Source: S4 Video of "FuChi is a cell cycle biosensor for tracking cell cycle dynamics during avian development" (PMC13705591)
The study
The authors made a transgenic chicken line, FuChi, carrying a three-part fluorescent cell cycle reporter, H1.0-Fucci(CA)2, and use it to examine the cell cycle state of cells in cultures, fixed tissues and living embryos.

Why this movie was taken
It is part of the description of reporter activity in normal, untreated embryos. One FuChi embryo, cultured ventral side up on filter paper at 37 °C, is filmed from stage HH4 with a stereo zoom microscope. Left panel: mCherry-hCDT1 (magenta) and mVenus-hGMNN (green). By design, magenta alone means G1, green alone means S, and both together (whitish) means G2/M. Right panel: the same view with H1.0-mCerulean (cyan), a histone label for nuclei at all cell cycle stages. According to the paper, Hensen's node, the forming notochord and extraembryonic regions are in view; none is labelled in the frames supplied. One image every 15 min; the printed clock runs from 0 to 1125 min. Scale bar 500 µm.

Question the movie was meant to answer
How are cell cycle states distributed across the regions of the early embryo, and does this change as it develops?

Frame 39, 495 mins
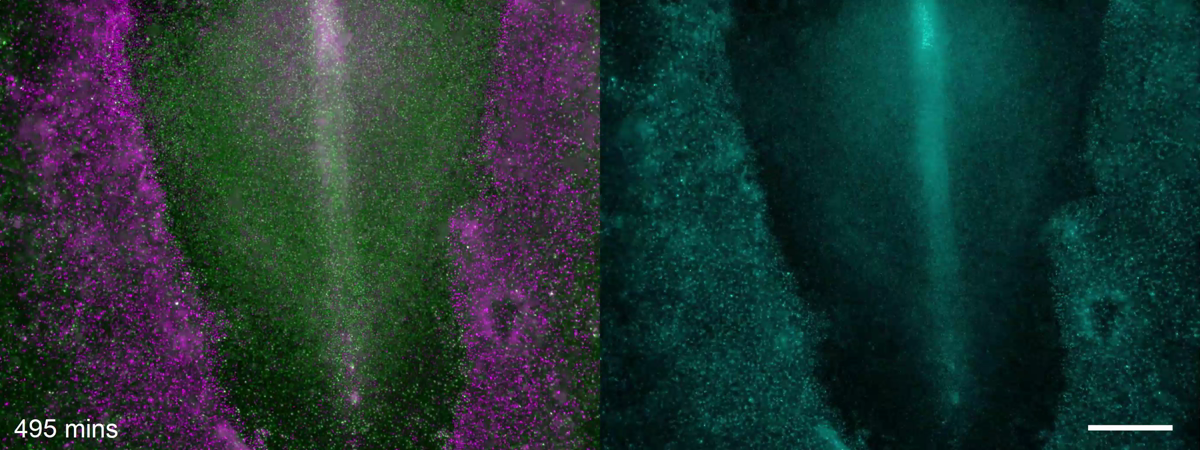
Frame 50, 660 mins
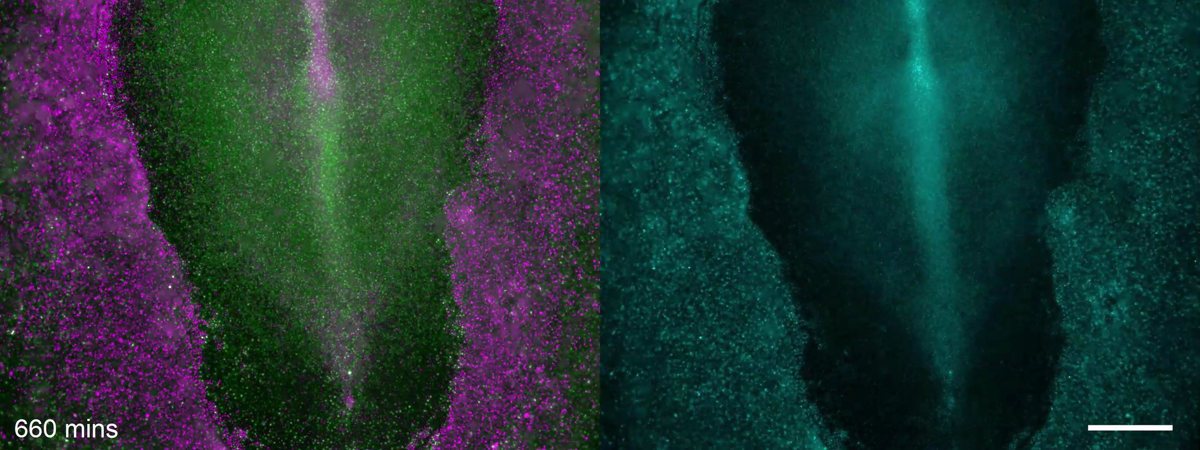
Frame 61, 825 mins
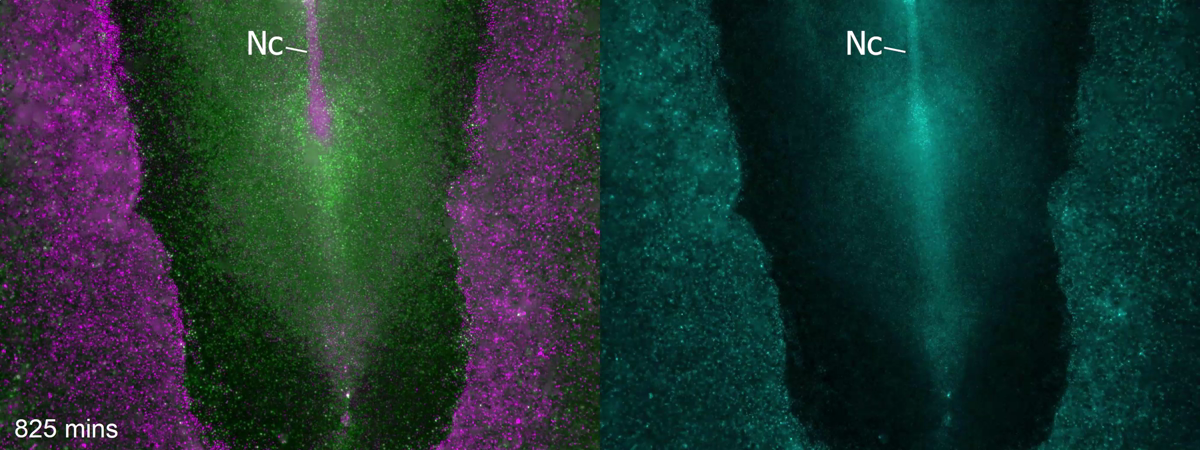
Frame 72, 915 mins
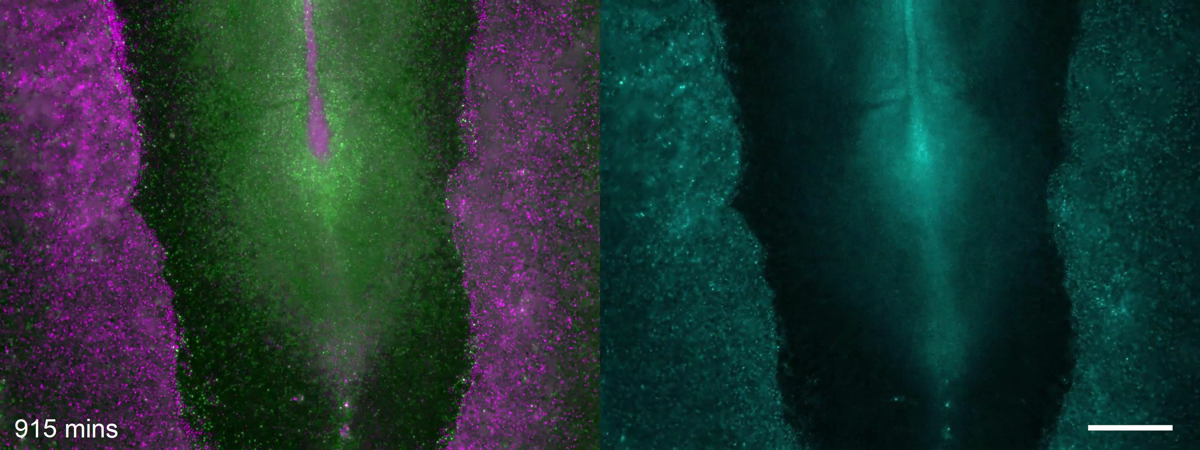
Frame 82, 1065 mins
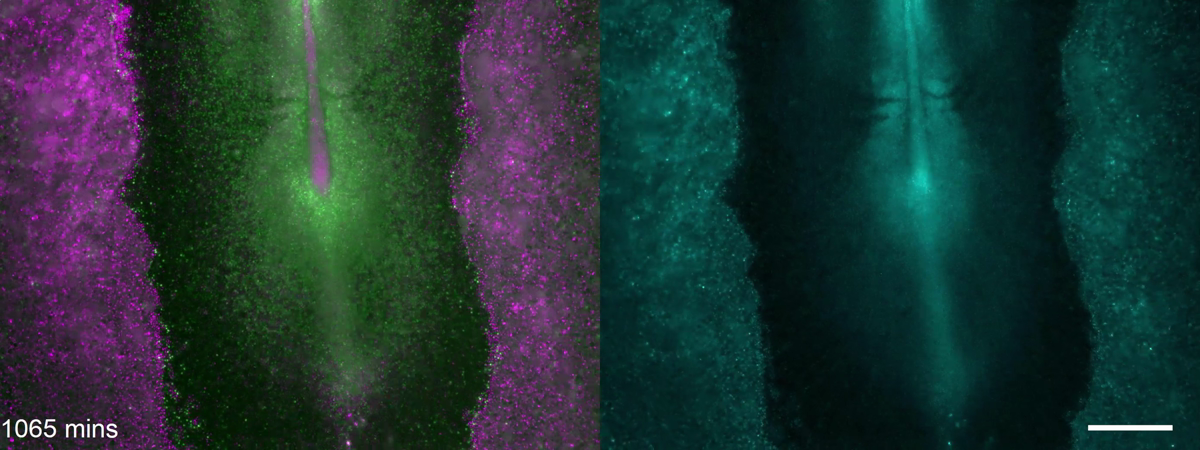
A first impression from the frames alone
A sharp CDT1/geminin boundary forms at the node's rear edge and travels with it. The frames show the node and rod turning CDT1-dominant between about 495 and 660 min. After that the boundary with the geminin-rich streak stays at the node's rear edge while the node retreats. A gradual slowing of cycling in maturing notochord would be expected to give a gradient along the rod. A sharp, moving step suggests that the phase change is tied to node residence or to a positional signal, before cells are laid down as notochord (inference). It also raises the question of how the node can pay out a G1-rich rod for hours: it may hold a hidden cycling pool, recruit from the geminin-rich tissue behind it, or use up a fixed stock.

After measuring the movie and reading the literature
A moving cell-cycle border behind the chick notochord
In one living chick embryo, the tissue becoming notochord is rich in a G1 marker while the tissue just behind it is rich in an S/G2 marker, and the border between them sharpens over hours and moves back with the retreating node; how it moves, by cells changing state or by one tissue sliding past another, could not be told.

When the chick node retreats it leaves the notochord in its wake. In this one embryo a border between a CDT1-rich (G1) rod and geminin-rich (S/G2) tissue behind it is real. It appears in all nine frames printed between 615 and 1125 min, with a log2 ratio falling from +0.4 to -0.8 at first and from about +0.7 or +0.8 to -1.1 or -1.3 after 885 min. It survives division by the histone channel and rank-transforming, although the positive side is small in ranks. Absolute levels over time cannot be used, as frames appear normalised.

The first reader's description needs narrowing. The border is not sharp at 495-660 min; it narrows from about 490 to 140 µm by 1065 min. The nuclear-density peak lies 200 µm in front of it early and 50-80 µm later, so it does not hold a fixed place on the node. It retreats at 63-84 µm/h depending on definition and period.

I first favoured recruitment of geminin-rich cells across the border, because it gains on nearby texture. The needed test went largely against this. Of 60 patch tracks that passed a forward-backward check, 23 ended in front of the border, but only 4 became CDT1-dominant: 4 of 17 early and 0 of 6 late, and only one of those six remained on the midline. The two channels are not independent samples. Texture beside the axis moves quite differently from the border, so tissue sliding explains the gain as well or better. Conversion, a fixed stock and sliding remain open; single nuclei and depth are unresolved.

CDT1 dominance is highest in the rear bulb and declines forward. That speaks against slow maturation along the rod, though overlying neural tissue could cause the decline. A positional signal or node-residence timer is untested: a plain junction of two tissues would look the same. Masked dorsal cycling cells are likely.

The source paper already reports G1-rich notochord, geminin-rich streak and a co-labelled node in this movie, and mesendoderm entering G1 after leaving the streak. No text found describes the border's motion. Fig 4E, which shows this stage, could not be opened. In mouse most ventral node cells are quiescent with cycling cells at the node-streak border, and zebrafish new notochord cells are G1. What is left as new is the sharpening and travel of the border, measured once; none of three other movies could test it.

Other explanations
1. Layer sliding: the G1 rod slides back beneath or between geminin-rich cells, making the border gain on texture without any change of state. For: 19 of 23 crossing patches did not change dominance, and lateral shear is strong. Against: early 4 of 17 did change. About 45% as the cause of the relative motion.
2. Recruitment with conversion to G1 at the border: about 30%. For: relative gain and 4 of 17 early changes. Against: 0 of 6 late; single nuclei unresolved. PMC11519809 (abstract opening) says the organizer stops recruiting from neighbouring ectoderm.
3. Fixed G1 stock paid out as rod: the relative gain no longer excludes it, because sliding explains that equally. About 20%.
(1-3 concern how the border moves; sliding and fixed stock can both hold.)
4. Optical masking of dorsal geminin-positive cells by the ventral rod: about 20% as main cause of sharpness. For: ventral widefield view; dorsal mouse node is fast-cycling. Against: geminin falls below the flanks, which added light alone cannot do, though scattering could.
5. Display or bleach correction: about 3%; ranks keep the step.
6. Slow maturation along the rod as source of G1: about 5-10%. CDT1 dominance is highest at the rear, although overlying neural tissue may cause the forward fall.
7. Positional signal or residence timer: cannot tell.

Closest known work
Nearest: PMC13705591 (source, opened): same movie; notochord G1, streak geminin, node co-labelled. Not stated there: a sharpening, travelling border.
PMC10497457 (opened): review citing Bellomo 1996 and Wymeersch 2019 that most ventral mouse node cells are quiescent while the caudal node-streak border has fast- and slow-cycling cells. Same arrangement; mouse, BrdU.
PMC4256085 (opened): zebrafish Fucci; new notochord cells are G1, from a mixed pool. Its travelling window is the later G1-to-S change. Same G1 state at notochord formation; differs in species and border.
PMC8812687 (opened): chick posterior-node resident cells enriched for G2/M genes, but pH3-positive cells throughout the node. No notochord step.
PMC13192143 (opened): review of the same result.
Bellomo et al. 1996 (not opened; title via): ventral node and notochord relatively quiescent.
PMC11519809 (abstract opening only): organizer becomes a stem zone and stops recruiting from neighbouring ectoderm.
Left as new: only the live kinetics of the border, in one chick embryo.

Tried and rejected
Conversion test: 4 of 23 crossing patches changed dominance, 0 of 6 late; recruitment claim withdrawn as the favoured reading. Earlier chained tracks had no forward-backward check and are superseded; 40 of 100 tracks failed that check, including 19 of 25 late CDT1 tracks. Border speed varies with definition (63-84 µm/h). Early Cerulean and CDT1 peaks moved faster than the border (107-109 µm/h), so the node-to-border distance is not fixed. Whole-pixel velocities had possible rounding bias; Cerulean velocities erratic, not used. Border finder failed before f46. S6 rod ratios mixed, from -0.37 to +1.52, with neural tube overlap and a wandering midline fit; not used as a repeat. Repeated frames removed; saturation negligible; absolute time courses abandoned. Main Figs 4 and 7 could not be opened.

